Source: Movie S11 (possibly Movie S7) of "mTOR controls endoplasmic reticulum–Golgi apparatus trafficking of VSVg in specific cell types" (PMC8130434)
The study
The authors use the RUSH assay to follow a model secretory cargo, VSVg, in living cells, and test whether blocking mTOR or lowering TSC1 alters its transport between the endoplasmic reticulum (ER) and Golgi apparatus.

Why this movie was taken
It is a control example. Human dermal fibroblasts (from a healthy donor, if Movie S11) were electroporated with a plasmid encoding an ER-anchored streptavidin hook and VSVg fused to streptavidin-binding peptide and EGFP. Biotin, added at 0 min, frees the cargo from the hook. The single grey channel shows VSVg-EGFP; no Golgi marker is shown. Single panel; spinning-disc maximum projections, one every 2 min, 37 °C. No scale bar is visible in the frames supplied.

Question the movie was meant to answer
Where is VSVg-EGFP in a control fibroblast before and after biotin, and how does its distribution change with time?

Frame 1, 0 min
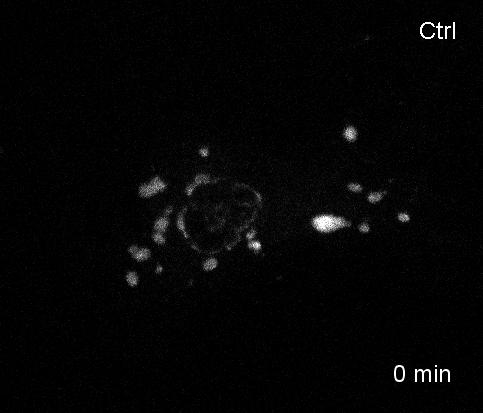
This fibroblast is holding its secretory cargo at the start of the pathway, in the ER. VSVg is a transmembrane glycoprotein that normally folds in the ER, is gathered by COPII coats at ER exit sites, and travels along microtubules to the Golgi, then on to the plasma membrane. Here the streptavidin hook retains VSVg-EGFP by its binding peptide; biotin takes over the streptavidin sites and should free the cargo as a wave, nearly synchronous within a cell but often variable between cells. The wider study asks whether mTOR or TSC1 sets the pace of that wave, and this control cell gives one example of the undisturbed timing.

At 0 min VSVg-EGFP outlines the nucleus in a thin, uneven rim, as expected for cargo held in the nuclear envelope, which is continuous with the ER. Most of the signal, however, sits in compact bodies beside the nucleus and farther out, the brightest well to one side. These are probably ER domains packed with cargo, perhaps because tetrameric streptavidin and weakly dimerizing EGFP cross-link membranes; aggregates or lysosomal cargo are alternatives that the response to biotin can test. A peripheral ER network is barely detectable, probably because its cargo is too dilute. No compact juxtanuclear Golgi ribbon is evident, and no cell-surface outline, so release has not visibly begun.

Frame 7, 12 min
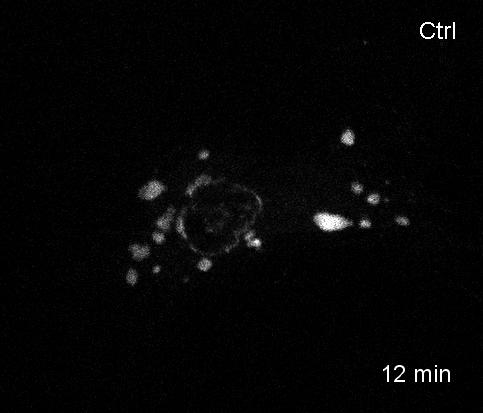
The fibroblast is still holding most of its VSVg-EGFP in the ER 12 min after biotin, with no visible wave of export. The nuclear envelope keeps its cargo rim, the dense bodies keep their signal, and no Golgi ribbon has filled. In other RUSH experiments, often in HeLa cells, VSVg commonly reaches the Golgi within about 10 to 20 min, so this cell is at the slow end or still in its lag. Biotin must enter the cell and displace the hook, and COPII coats must then collect the freed cargo; densely packed domains would probably delay both steps. Small early export could be hidden by the bright bodies.

The bodies barely shift, and a few elongated ones become slightly more compact, perhaps as their membranes relax. Staying in place for 12 min weakly favours anchored ER domains or aggregates over lysosomes, which usually travel along microtubules, but does not settle it.

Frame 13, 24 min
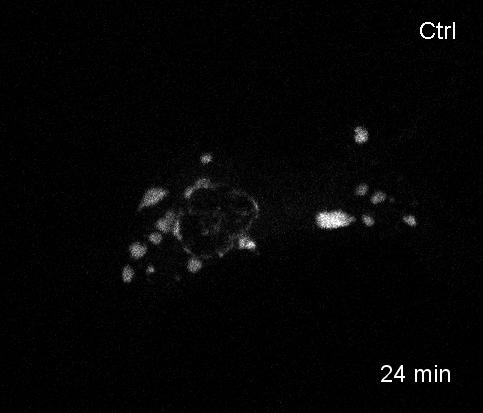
The fibroblast still keeps most of its visible VSVg-EGFP in the ER 24 min after biotin. The nuclear envelope retains its cargo rim and the dense bodies keep their signal, with no Golgi ribbon or cell-surface outline appearing. This is slow but not outside the known range: in HeLa cells carrying a VSVg RUSH cargo, the Golgi load peaked within 20 min in only about half of cells, and cells with more cargo tended to respond later (PMC11811055). Slow biotin uptake is one known cause (PMC12708715), and a cell with much hook needs more biotin before its cargo comes free. A long lag before release is therefore the simplest reading here. Cargo too cross-linked or misfolded for COPII to collect remains possible, and the movie cannot yet separate these.

The bodies are not rigid. The paired body beside the nucleus draws into a more continuous mass, and a larger one on the opposite side gains a tapered end, which fits deformable, membrane-bound ER better than hard aggregates. The outermost bodies also creep slightly away from the nucleus, mostly late in the interval, probably carried by ER sliding or cell-shape change. That slow drift does not look like export: cargo bound for the Golgi should converge beside the nucleus.

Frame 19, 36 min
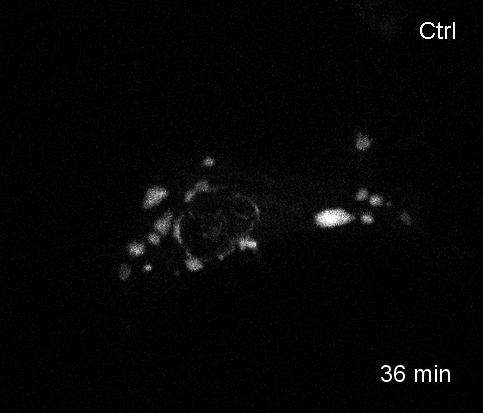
The fibroblast still has no Golgi ribbon or cell-surface outline 36 min after biotin, but its dense bodies no longer behave alike. The outermost ones, at both ends of the cell and the isolated far upper body, lose VSVg-EGFP signal progressively from about 30 min; by 36 min the end bodies have lost more than half and the far upper one roughly 40%. The cluster just beyond the brightest body, the brightest body itself and those near the nucleus keep theirs. Simple bleaching would probably dim them all.

Peripheral ER domains may be loosening first, letting freed cargo diffuse into the continuous ER, perhaps because biotin overcomes the hook sooner in small, thin parts of the cell. The faint haze between nucleus and brightest body does not support this yet: it has been there since 0 min and has not clearly grown. Focus drift is an alternative, since the cell is thinnest at its ends, but it is the weaker one: the body at one end fades without spreading or losing its sharp edge, and its close neighbours stay bright.

The outward creep noted earlier does not continue everywhere; bodies beyond the brightest one now ease slightly inward. This suggests sliding ER or cell-shape change, not directed Golgi transport. Further dimming with juxtanuclear gain would support release.

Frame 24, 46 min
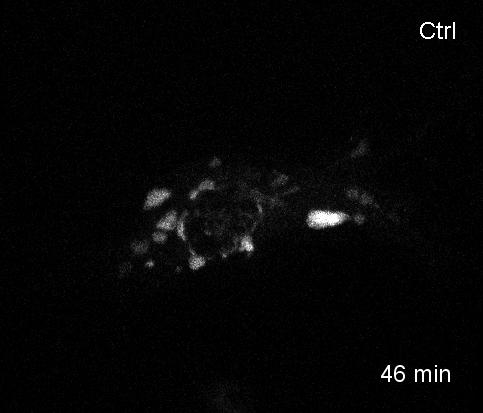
VSVg-EGFP is now probably starting to reach the Golgi. New patches and short strands of cargo gather just outside the nucleus, on the side facing the brightest body. They are barely visible at 38 to 40 min, distinct by 42, and extended by 46. That site and fragmented ribbon-like shape fit a filling juxtanuclear Golgi, although ER-Golgi intermediates are possible without a Golgi marker.

Emptying spreads inward over the same minutes. The outermost bodies fade almost completely, and the next ones in now follow: the cluster just beyond the brightest body loses about half its signal after 38 min, and the neighbour of the outermost body at the opposite end loses about two thirds. Loss at the periphery with gain beside the nucleus is the pairing expected of release: freed cargo probably diffuses through the ER, exits in COPII carriers, and moves inward along microtubules. Focus drift may still contribute to the dimming, but it would not make bodies fade in sequence while a new structure fills. The far upper body stretches into a tapered streak as it fades, again suggesting pliable membrane.

The brightest body and most near the nucleus retain their cargo, so release is uneven and the Golgi pool is still small. No surface outline appears.

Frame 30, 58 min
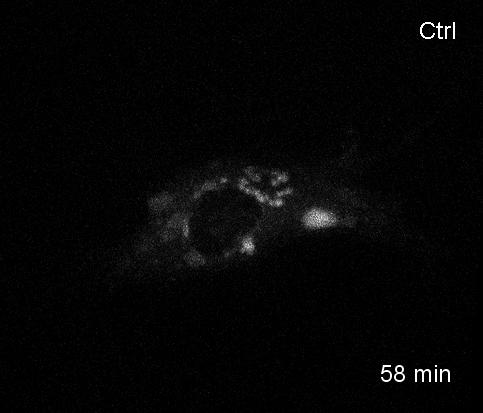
The fibroblast is now delivering VSVg-EGFP to what is almost certainly its Golgi. The faint juxtanuclear strands thicken and link into a looped, beaded ribbon, clear by 54 min and among the cell's strongest structures by 58, with its signal roughly tripled since 46 min. Fusing ER-derived carriers probably supply it faster than cargo leaves.

The dense bodies empty in turn: those beyond the brightest body nearly vanish, the remaining ones across the nucleus dim from about 50 min, and the brightest body, probably saturated until then, shrinks and drops sharply between 56 and 58 min. The paired body beside the nucleus holds its cargo until about 54 min, then falls too. Distance from the nucleus therefore does not fully set the order; the largest store also resists longest. The nuclear rim and its inner folds fade by 58 min. Meanwhile, from 54 to 56 min, a diffuse haze spreads through the cell, probably cargo freed into the continuous ER, although out-of-focus light may add to it.

This emptying after biotin favours cross-linked ER domains that loosen, and argues against the permanently misfolded or lysosomal cargo considered earlier. Focus drift alone would not build a ribbon. No distinct surface outline or post-Golgi carriers are visible.

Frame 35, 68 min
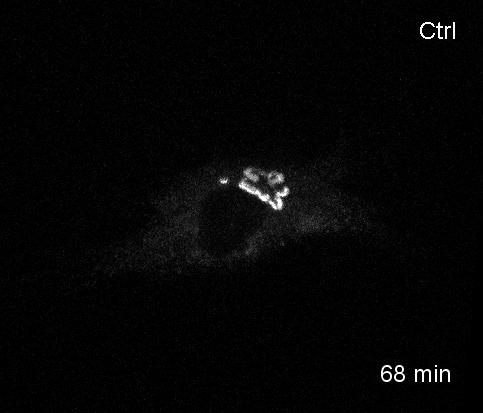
The fibroblast is now moving VSVg-EGFP out of its last dense ER stores while the Golgi becomes its brightest cargo compartment. The brightest body and the one beside the nucleus fade in place, steeply until about 62 min, then melt into the diffuse haze; neither travels toward the Golgi. Their cargo therefore probably disperses through continuous ER and leaves in COPII carriers too small or fast to resolve here. That haze is dim but fills the whole cell, so the ER may still hold about as much cargo as the ribbon.

The Golgi ribbon brightens steadily, about doubling over these 10 min, but keeps its looped layout, so cargo is probably filling a standing organelle. Its nucleus-facing strand becomes the most continuous and intense. A separate spot beside the nuclear envelope also persists and brightens, probably a detached Golgi element or a large ER-Golgi intermediate.

The brightest body needed only about 6 min to lose most of its cargo, after holding it for 56 min. This suggests that cargo release, rather than ER-to-Golgi transport, caused most of the earlier delay. The haze eases after 64 to 66 min, consistent with ER draining. Ongoing Golgi gain means arrival still exceeds exit; no surface outline or clear post-Golgi carriers appear.

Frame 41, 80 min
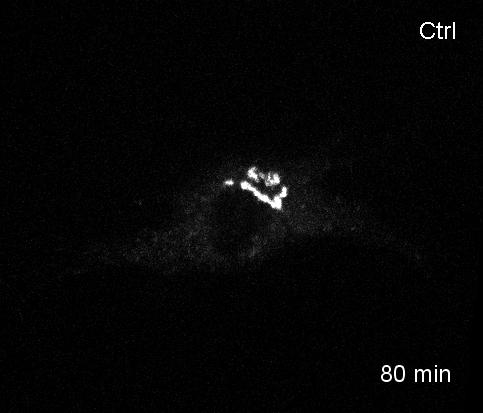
The fibroblast keeps concentrating VSVg-EGFP in its Golgi while the ER drains slowly. The nucleus-facing strand brightens and its beads merge into a nearly continuous band by about 76 min, probably as neighbouring stacks fill. It now looks saturated, so its signal can no longer show whether arrival still exceeds exit. The haze around the nucleus is lower at 80 min than at 68, suggesting a slow tail of cargo still leaving the ER after the main wave. The fall is not smooth: the haze dips at 70 to 72 min and partly recovers by 74, as a brief shift in imaged depth would do.

The Golgi lobes farther from the nucleus also brighten, then break from ring-like outlines into clumps by 80 min, leaving a clearer gap to the main strand; local ribbon remodelling or tilting could do this. The detached element stays beside the nuclear envelope and lengthens from 78 min without joining the ribbon.

From about 74 min the thin edges at both cell ends look sharper, and scattered faint specks are visible. They are weak evidence for surface arrival: faint cargo was already present at the ends near 64 to 66 min, dropped out together with the haze, and came back with it. Peripheral ER passing in and out of the imaged depth explains them at least as well as post-Golgi carriers or surface cargo.

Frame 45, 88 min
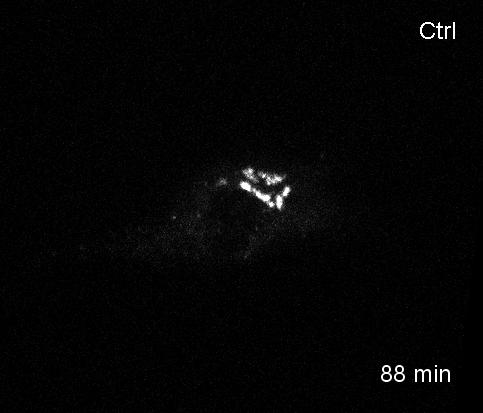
The fibroblast's Golgi has probably passed its peak load of VSVg-EGFP and may be starting to pass cargo on, although a shift in imaged depth could mimic this. The nucleus-facing strand, nearly continuous at 82 min, breaks into beads by 84 min and separates from its short side arm by 86 to 88 min. The outer lobes turn grainier and dimmer, and the detached element fades from 84 min. Where the signal falls below saturation, thin bridges between stacks would drop out first, so the ribbon need not have been cut.

The haze falls by about 40% between 82 and 86 min, across the whole cell at once, and both thin cell ends fade with it. The Golgi does not gain what the haze loses and no surface signal replaces it, so this drop is too abrupt to read as ER draining; a focus shift is the likelier main cause, with slower draining beneath it. The ribbon loses only about 15%, partly hidden by saturation.

A few sharp specks lie across the nucleus from the Golgi, but they are not clearly more numerous than a few minutes earlier; post-Golgi carriers, late ER-to-Golgi carriers and endosomes would all look like this.

The fading ends weaken the earlier hint of surface arrival further. At 88 min the Golgi holds the largest concentrated pool of cargo, so this control cell demonstrates ER-to-Golgi transfer but not surface delivery.

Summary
The fibroblast uses its ER as a cargo store and its Golgi as the first destination, and biotin opens the route between them. At 0 min the streptavidin hook holds VSVg-EGFP in the nuclear envelope and in dense bodies, probably cargo-packed ER domains. The cell keeps this pattern through 24 min, with bodies that deform but do not empty. The outermost bodies dim from about 30 min, those just inside them from about 38 to 40 min, and faint juxtanuclear strands, probably Golgi, appear at 38 to 42 min. The main wave follows: a looped ribbon is clear by 54 min, the brightest body collapses from 56 to 62 min, and the ribbon is the brightest structure from 60 min, about half filled. The rest of the store disperses into a diffuse haze by 68 min. Freed cargo probably spreads through continuous ER, leaves in COPII carriers not resolved here, and fuses into a standing Golgi. The ribbon peaks at about 74 to 82 min. By 88 min it looks beaded and slightly dimmer. The haze drops abruptly at the same time, too fast and too evenly for ER draining alone, so a focus shift probably contributes and Golgi exit is only a possibility.

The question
Before release took visible effect, this control fibroblast held VSVg-EGFP in the nuclear envelope and dense, probably ER-derived bodies (0 and 24 min). After biotin, cargo began collecting beside the nucleus at about 38 to 46 min. By 68 min the Golgi-like ribbon was the main concentrated pool, with a dim, cell-wide haze still holding a comparable total, and it remained so at 88 min. The movie answers the question clearly for the order and approximate timing of this redistribution in one cell. It answers only partly for compartment identity, because no ER or Golgi marker is shown, and for late Golgi filling, because the ribbon saturates. Surface delivery is not shown. One cell cannot define the normal rate, nor show any effect of mTOR or TSC1.

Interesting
1. The dense bodies empty in place after a long lag, the outermost first and the largest last. Hook and cargo may cross-link ER membranes until biotin loosens them. The emptying is clear, the mechanism moderately likely; most of the similar bodies in a TSC1-depleted fibroblast of the same study disperse as its Golgi fills, so they are not peculiar to this cell. Test with an ER marker, a labelled hook, photobleaching recovery, electron microscopy and monomeric EGFP cargo.

2. Release, more than transport, may set this cell's pace: the lag lasts about 40 min, the Golgi then fills over some 25 to 30 min, and the brightest body empties in about 6. Confidence is moderate. The TSC1-depleted fibroblast began filling its Golgi at about 10 to 12 min, but one cell of each kind cannot tie this to TSC1: in HeLa cells the VSVg delay varies widely and tends to lengthen with cargo expression (PMC11811055), partly because biotin enters slowly (PMC12708715). Such variation could mask or mimic an mTOR effect. Vary biotin dose and cargo expression, use biotin methyl ester, and image a COPII marker such as SEC31 alongside cargo.

3. The ribbon breaks into beads from 84 min. Thin bridges may fall below detection as cargo leaves, or the Golgi may remodel. In the TSC1-depleted fibroblast the ribbon also beads while carriers spread out, some 30 to 40 min after filling, which would place exit near the end of this movie. Confidence is low, as the whole cell dims here and specks do not clearly multiply. Image longer, unsaturated and with focus lock, with cis- and trans-Golgi markers and surface VSVg staining.

